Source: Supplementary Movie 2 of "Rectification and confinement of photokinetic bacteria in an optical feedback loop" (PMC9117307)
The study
The authors use E. coli lacking ATP synthase and expressing the light-driven proton pump proteorhodopsin. In a sealed, oxygen-depleted chamber 10 µm high, swimming speed rises with green light intensity. A projector returns a processed image of the cells to the sample, to test whether light based on their earlier positions alters their movement and distribution.

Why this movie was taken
It tests the radial version of the feedback. Each cell's image is enlarged to a bright spot (radius 2 µm), shifted 1.8 µm towards a centre and projected after 0.1 s. Speed is about 10 µm/s in bright light and 5 µm/s in the dim background. A central circle is uniformly bright; its radius is set to 145, 127, 109, 91 then 73 µm, 10 min each. Feedback is switched off at the end (labelled). Single dark-field view, 10x objective: bacteria are white on black; green light is filtered from the camera. Black side bars are not sample. Playback is 10x or 40x real time, as labelled; frame interval not given.

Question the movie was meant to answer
How, if at all, do the distribution and movement of the bacteria depend on the feedback and the circle size?

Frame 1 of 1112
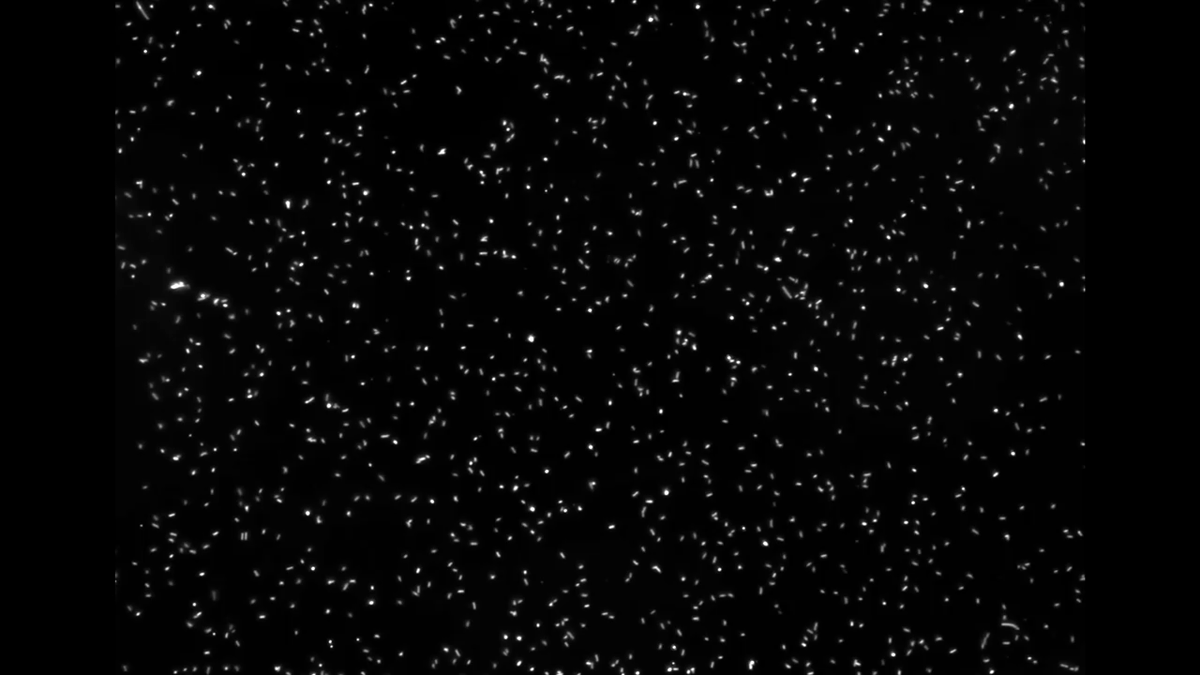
These E. coli are single rods that swim by spinning helical flagella, too thin to see here, with motors driven by protons flowing back into the cell. Respiration normally pumps those protons out. With oxygen depleted, proteorhodopsin takes over, so green light sets the proton motive force and therefore the speed. Without ATP synthase, a major proton path across the membrane is missing, which in other work makes speed follow light quickly.

The feedback does not steer the cells; it makes speed depend on heading. In 0.1 s a cell covers 0.5–1 µm, so one heading inward should still lie within its shifted bright spot, while one heading outward should already be outside it, in dim light. Fast inward and slow outward runs, with reorientation between them, could produce a net drift toward the centre. Inside the uniformly lit circle that bias should vanish.

At present the population looks unbiased: roughly a thousand cells are scattered across the field, pointing in all directions, with no central excess or circular edge. A few elongated cells, probably filaments that failed to divide, and small clusters, perhaps chance encounters or stuck cells, interrupt the spread. One frame cannot show speed, so this is the baseline for distribution only.

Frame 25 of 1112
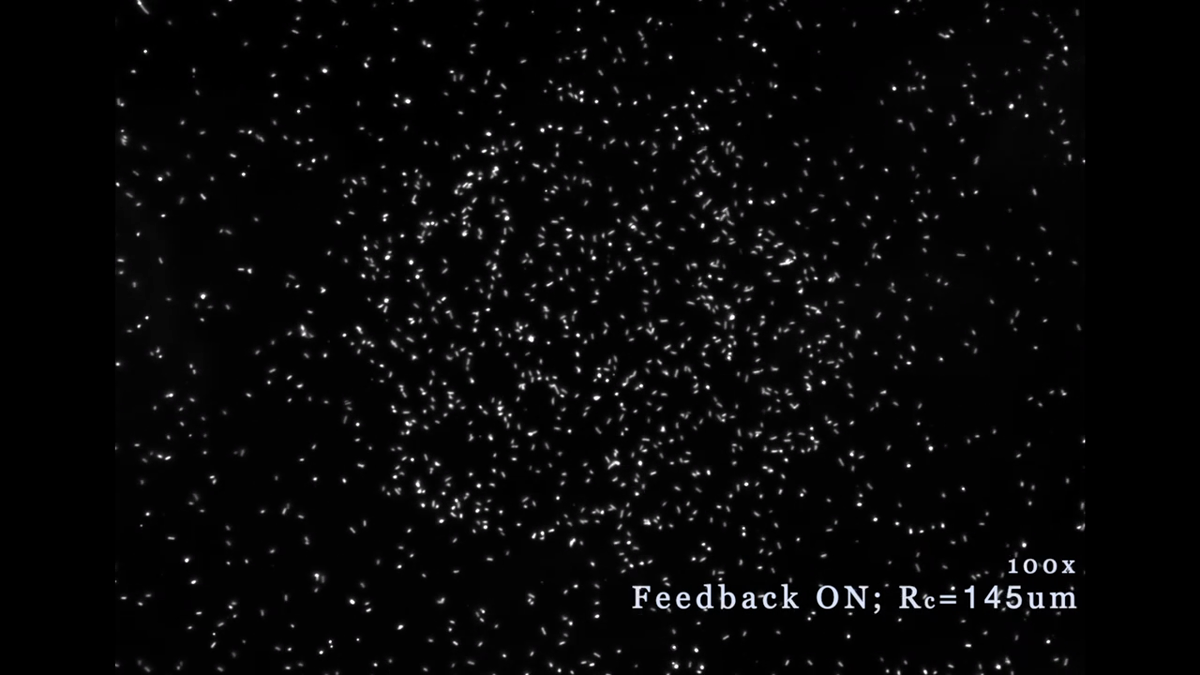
The bacteria are drifting inward and filling the central area, so making speed depend on heading now moves the whole population. Within about 30 s of the 145 µm feedback label appearing, a band of extra cells outlines the rim near that radius, about a quarter denser than the middle, while the surround thins; the middle then fills more slowly. Growth cannot explain this in what is probably under a minute and a half (the on-screen label reads 100x): the disc fills as its surroundings empty.

Speed differences alone would predict the reverse, because swimmers usually accumulate where they are slow, and the circle is uniformly bright. The result therefore supports fast inward and slow outward runs, which at 10 and 5 µm/s could give a drift of 1–2 µm/s; the early inflow corresponds to roughly 1 µm/s.

The rim-first order is what a bias that stops at the edge should give: arrivals are delivered to the boundary and reach the middle only by unbiased swimming. Cells inside point in all directions, without a central peak. Cells swimming out are probably brought back by the feedback.

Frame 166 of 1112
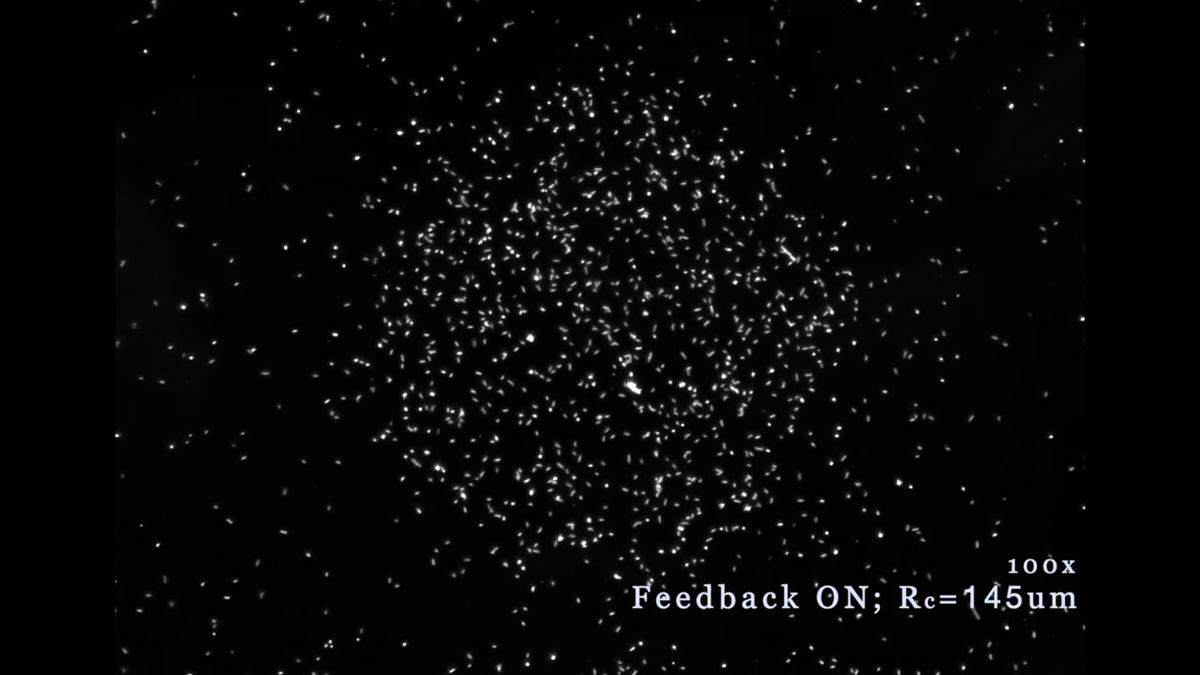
The population has largely finished gathering and is settling into a near-steady state, in which inward drift balances outward wandering. The surround keeps thinning and gaps inside the disc fill in, mostly in the earlier part of the interval; after that the rim, taken where density falls by half, stays roughly 20 µm outside the 145 µm circle with little further change.

The early band along the rim fades as the middle catches up, leaving the disc nearly flat. Inside, cells keep changing places and point every way, with no lasting central peak. Unbiased swimming at one speed would spread them like this.

The edge is soft, with a fringe of cells outside it. Such a fringe, and the overhang beyond the circle, are expected because the feedback does not turn outward swimmers around; it probably just slows them until they reorient and run back quickly.

One bright cell inside the disc stays put throughout, probably stuck to the glass, while its neighbours rearrange. Stragglers far outside may be non-motile or newly arrived. A compact bright body, probably a small aggregate of cells, comes in from outside the left rim early in the interval and then wanders inside the disc.

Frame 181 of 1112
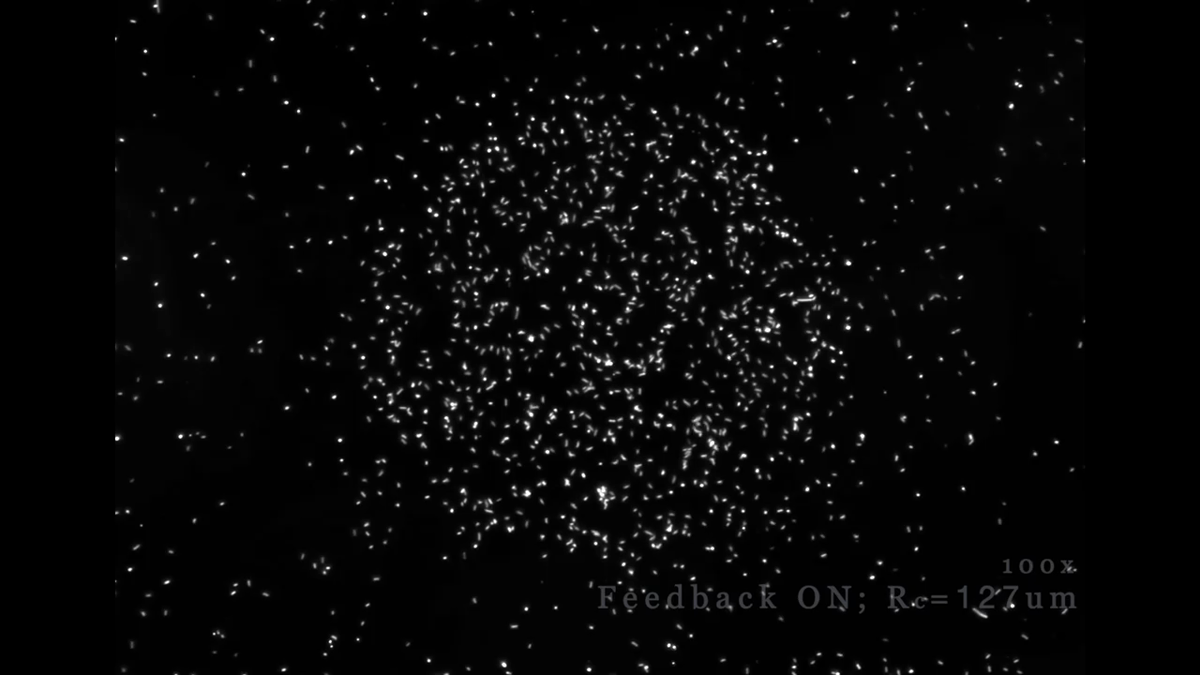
The bacteria hold their steady state at the 145 µm setting right up to the change. The disc keeps the same extent and roughly even filling while the cells inside rearrange completely between frames, so this is a balance of traffic in and out rather than immobile cells. The label now fades to 127 µm, but the population has not visibly contracted.

A short lag is expected: the smaller circle simply exposes the outer 18 µm to heading-dependent speed. Cells there should begin to be carried inward, probably within tens of seconds at 1–2 µm/s, whereas those deeper inside still get uniform light.

The bright aggregate moves from near the centre toward the rim, alternating between compact and looser forms. It is probably several cells loosely attached, pushed by their own flagella or by neighbours; its outward course fits unbiased wandering inside the circle. The stuck cell nearby has not moved, which argues against stage drift.

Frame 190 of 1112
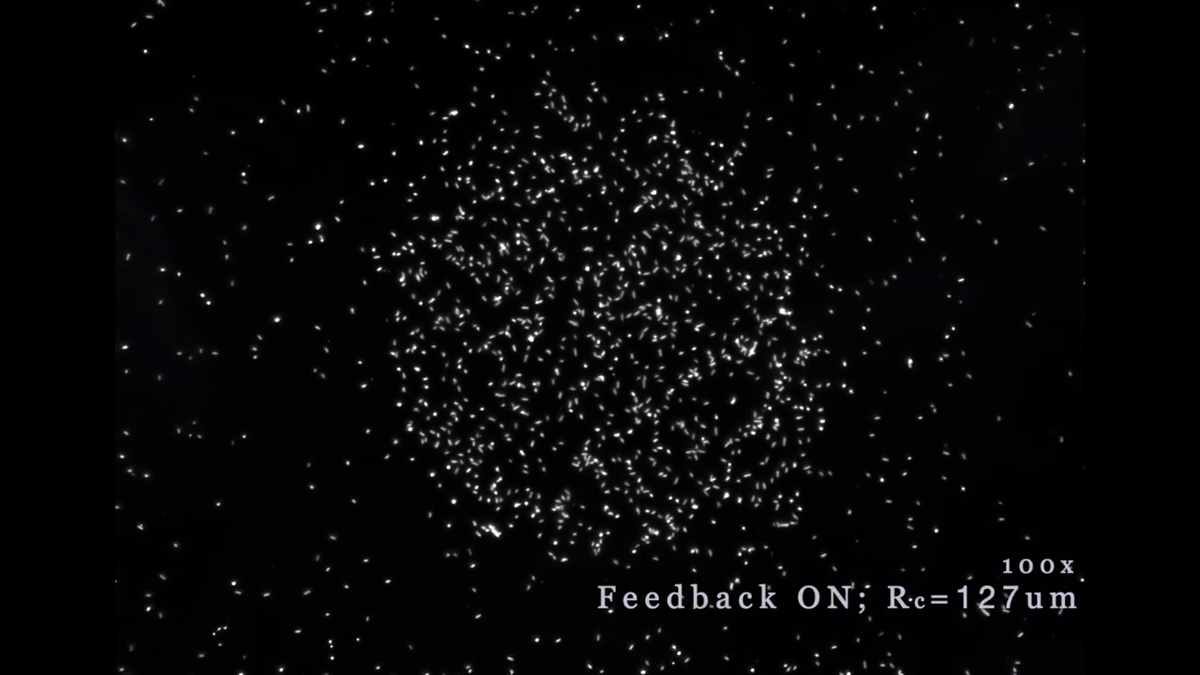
The population is contracting to fit the smaller circle: cells stranded in the newly exposed outer ring are drifting inward. The rim pulls in on all sides by about 10–15 µm, nearly the 18 µm step in circle radius, with the lower side following last. The first 10 min setting spanned about 178 frames, so this took roughly 30 s: the rim moves at about 0.5 µm/s, somewhat slower than the drift predicted earlier.

The adjustment starts at the rim, as expected if only cells now outside 127 µm experience heading-dependent speed. Cells inside keep rearranging in all directions without gathering at the middle; they probably just receive the newcomers and become slightly more crowded. The boundary is therefore set by where the speed bias begins, though the disc settles some tens of micrometres outside it.

The bright aggregate travels along and out to the rim, ending outside the new circle while single cells move in. Probably its cells pull in different directions, so light tied to position cannot readily give the cluster a coherent inward run.

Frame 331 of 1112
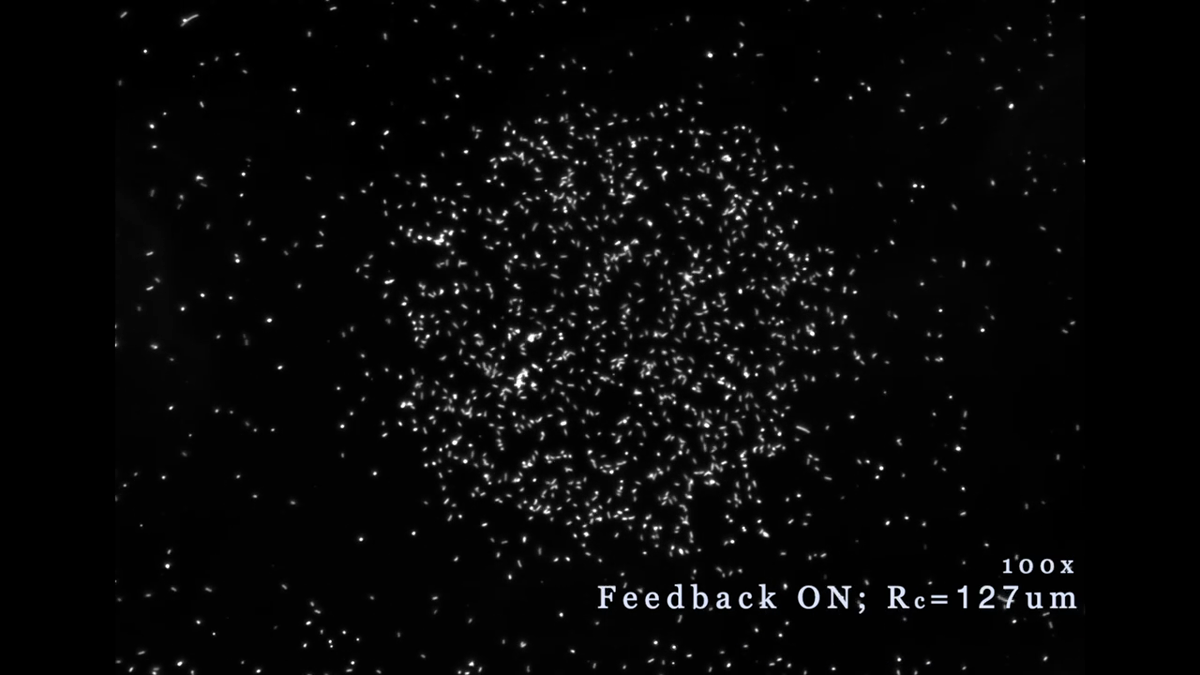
The population holds a steady state in the smaller circle for what is probably most of the 10 min setting. The last of the contraction finishes early, and the rim then just fluctuates about 25 µm outside the 127 µm circle. Cells inside rearrange completely, so the unchanging edge again reflects balanced traffic, with outward wanderers probably carried back.

Inside, the cells stay spread in all directions with no lasting central peak; gaps and crowded patches come and go, as expected for uniform speed and random headings. The sparse surround barely thins further, so its swimmers may be matched by leakage from the disc. One bright cell far outside has not moved and is probably stuck: the feedback can gather only cells that swim.

Aggregates now appear at changing places inside and along the rim. If the earlier one is among them, it came back in, which weakens my suggestion that clusters escape the bias.

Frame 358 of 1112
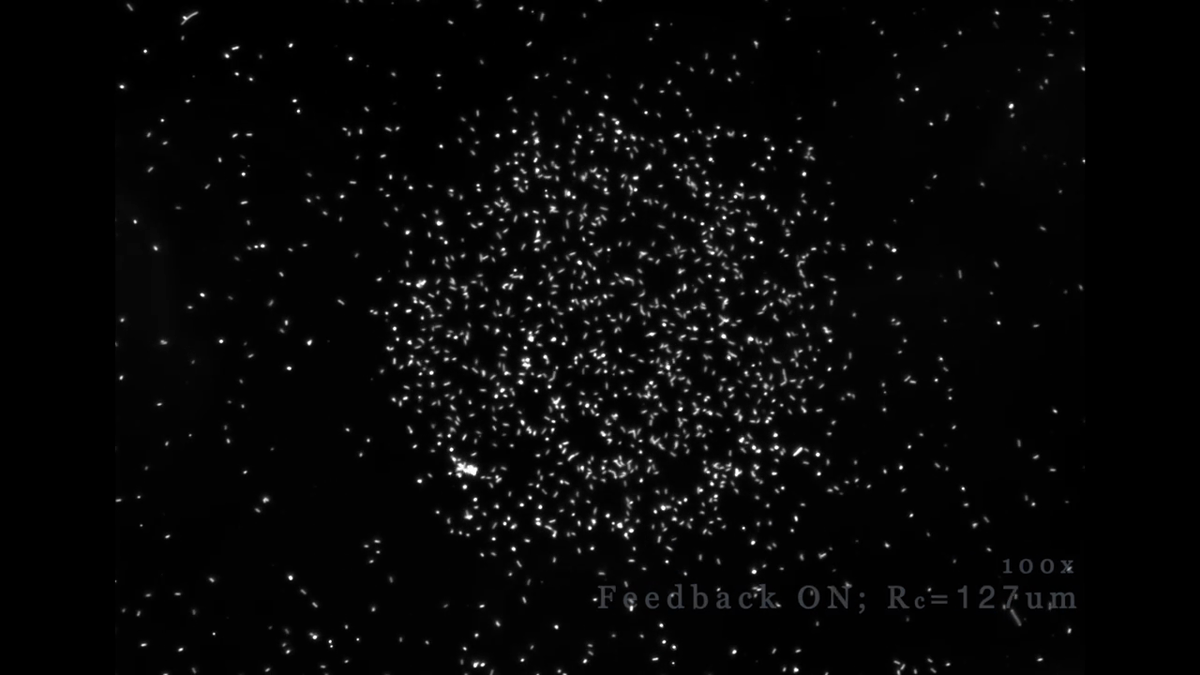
The population simply holds its steady state to the end of the 127 µm setting. The edge only fluctuates, and the cells inside exchange places and point every way with no central peak, so the circle still confines traffic without gathering cells to its middle. The label is now fading, but no contraction has begun. The next cells to be exposed to the bias should be those between 127 and 109 µm.

The aggregate moves outward from inside the disc to the rim, then along it without leaving, dipping back inside once, while the stuck cell nearby stays put. It travels tens of micrometres in about a minute and a half, much too far for passive diffusion of such a large body. Its own flagella or swimming neighbours are therefore probably pushing it. Its path fits unbiased wandering, and staying at the rim further weakens the idea that clusters escape.

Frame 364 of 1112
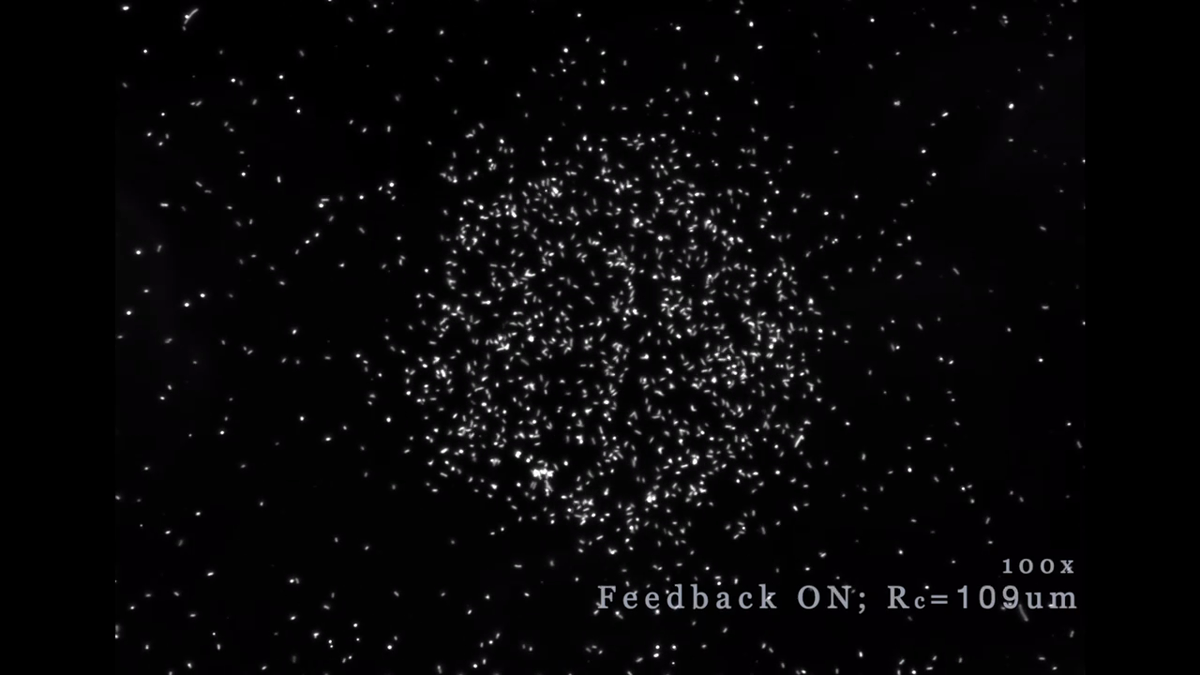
The population is contracting again: bacteria left outside the new 109 µm circle are being carried inward, as fast inward and slow outward runs would do. The disc's rim pulls in by about 13 µm within about six frames, most of its eventual shift. At 178 frames per setting this is roughly 20 s, or about 0.6–0.7 µm/s, below the 1–2 µm/s that the two speeds could give, perhaps because the rim also has to wait for cells to reorient. The lower side again comes in last. Inside, cells keep every heading and form only passing crowded patches, so newcomers spread through the disc without building a central peak.

The aggregate first slides along the old rim, covering nearly 50 µm within two frames, about single-cell swimming speed, so its flagella probably can push together. It then moves almost 30 µm inward with the shrinking edge. This weakens my frame 190 view that feedback cannot readily carry clusters inward, though chance wandering remains possible.

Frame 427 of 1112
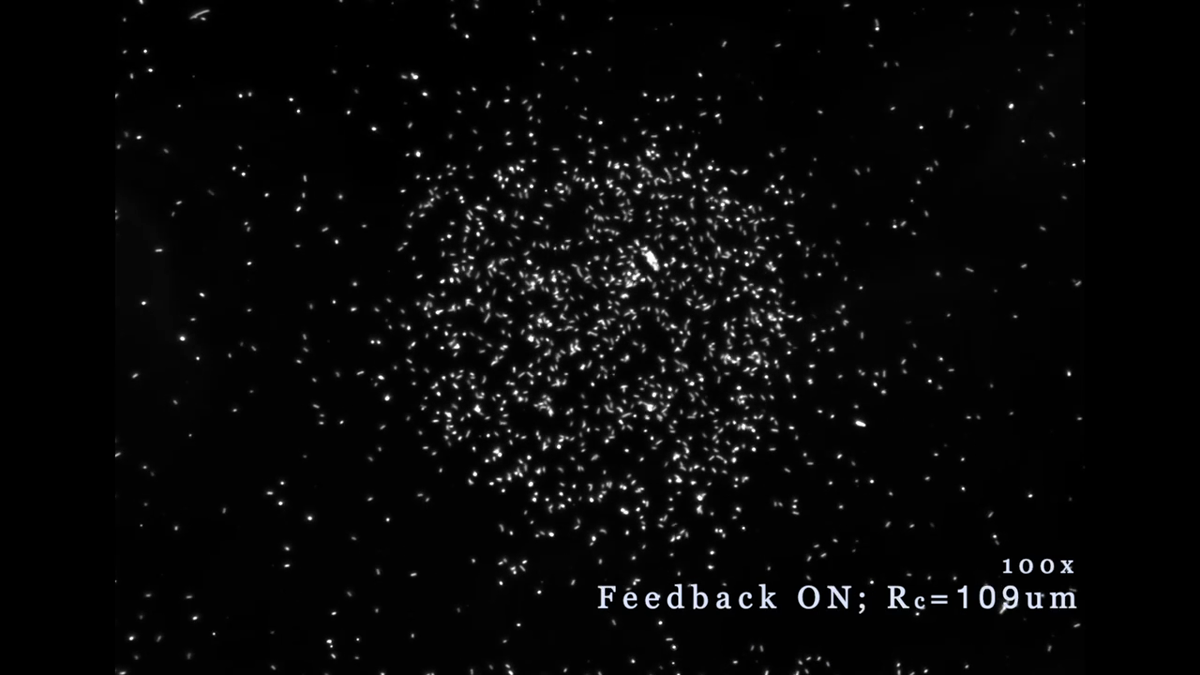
The bacteria settle into a third steady state, now at 109 µm. The last of the contraction appears to finish early, and the edge then only fluctuates over about three and a half minutes. Cells inside trade places completely and keep every heading; gaps and crowded patches come and go without building a central peak. A fringe persists outside, as expected if outward swimmers are slowed but not turned.

A bright aggregate, probably the same one, crosses the disc, reaches the opposite rim and returns inside, covering over 100 µm in roughly 35 s. Its turning back fits confinement by the feedback, though one return could be chance.

An elongated body, probably a filament, leaves the rim and lingers some 20–45 µm outside, changing orientation. Its length far exceeds the 1.8 µm shift, so its own bright spot probably covers much of it whichever way it heads, weakening the bias. Poor motility is an alternative.

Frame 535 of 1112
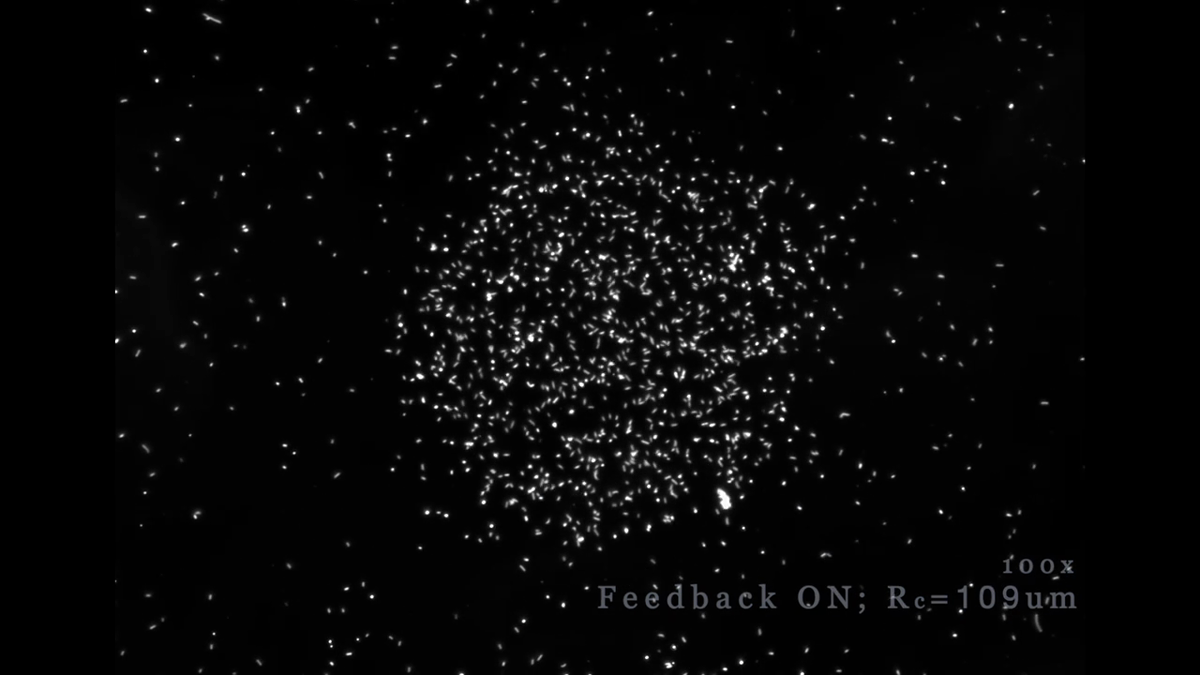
The bacteria hold the balance of traffic at the 109 µm setting through to the fading of the label, and no contraction has begun. The rim stays near 137 µm, nearly 30 µm outside the circle, even though the cells inside exchange places completely, point every way and build no lasting central peak. This setting again spans about 178 frames, or roughly 3.4 s each.

The aggregate ranges widely: it swims out to nearly 180 µm from the centre, follows the rim, cuts back to well inside the disc late in the interval, and is at the rim again by the end. It keeps returning, although unrestricted wandering at that speed could have carried it away. This adds support for feedback confining clusters, but only loosely.

Averaged over the setting, the fringe is about 10–15% denser on the upper and right sides than on the left. Reorienting stragglers alone should not favour a side, so a slight light misalignment there might weaken the bias.

Far outside, a filament changes orientation but hardly moves, so it is probably tethered or poorly motile.

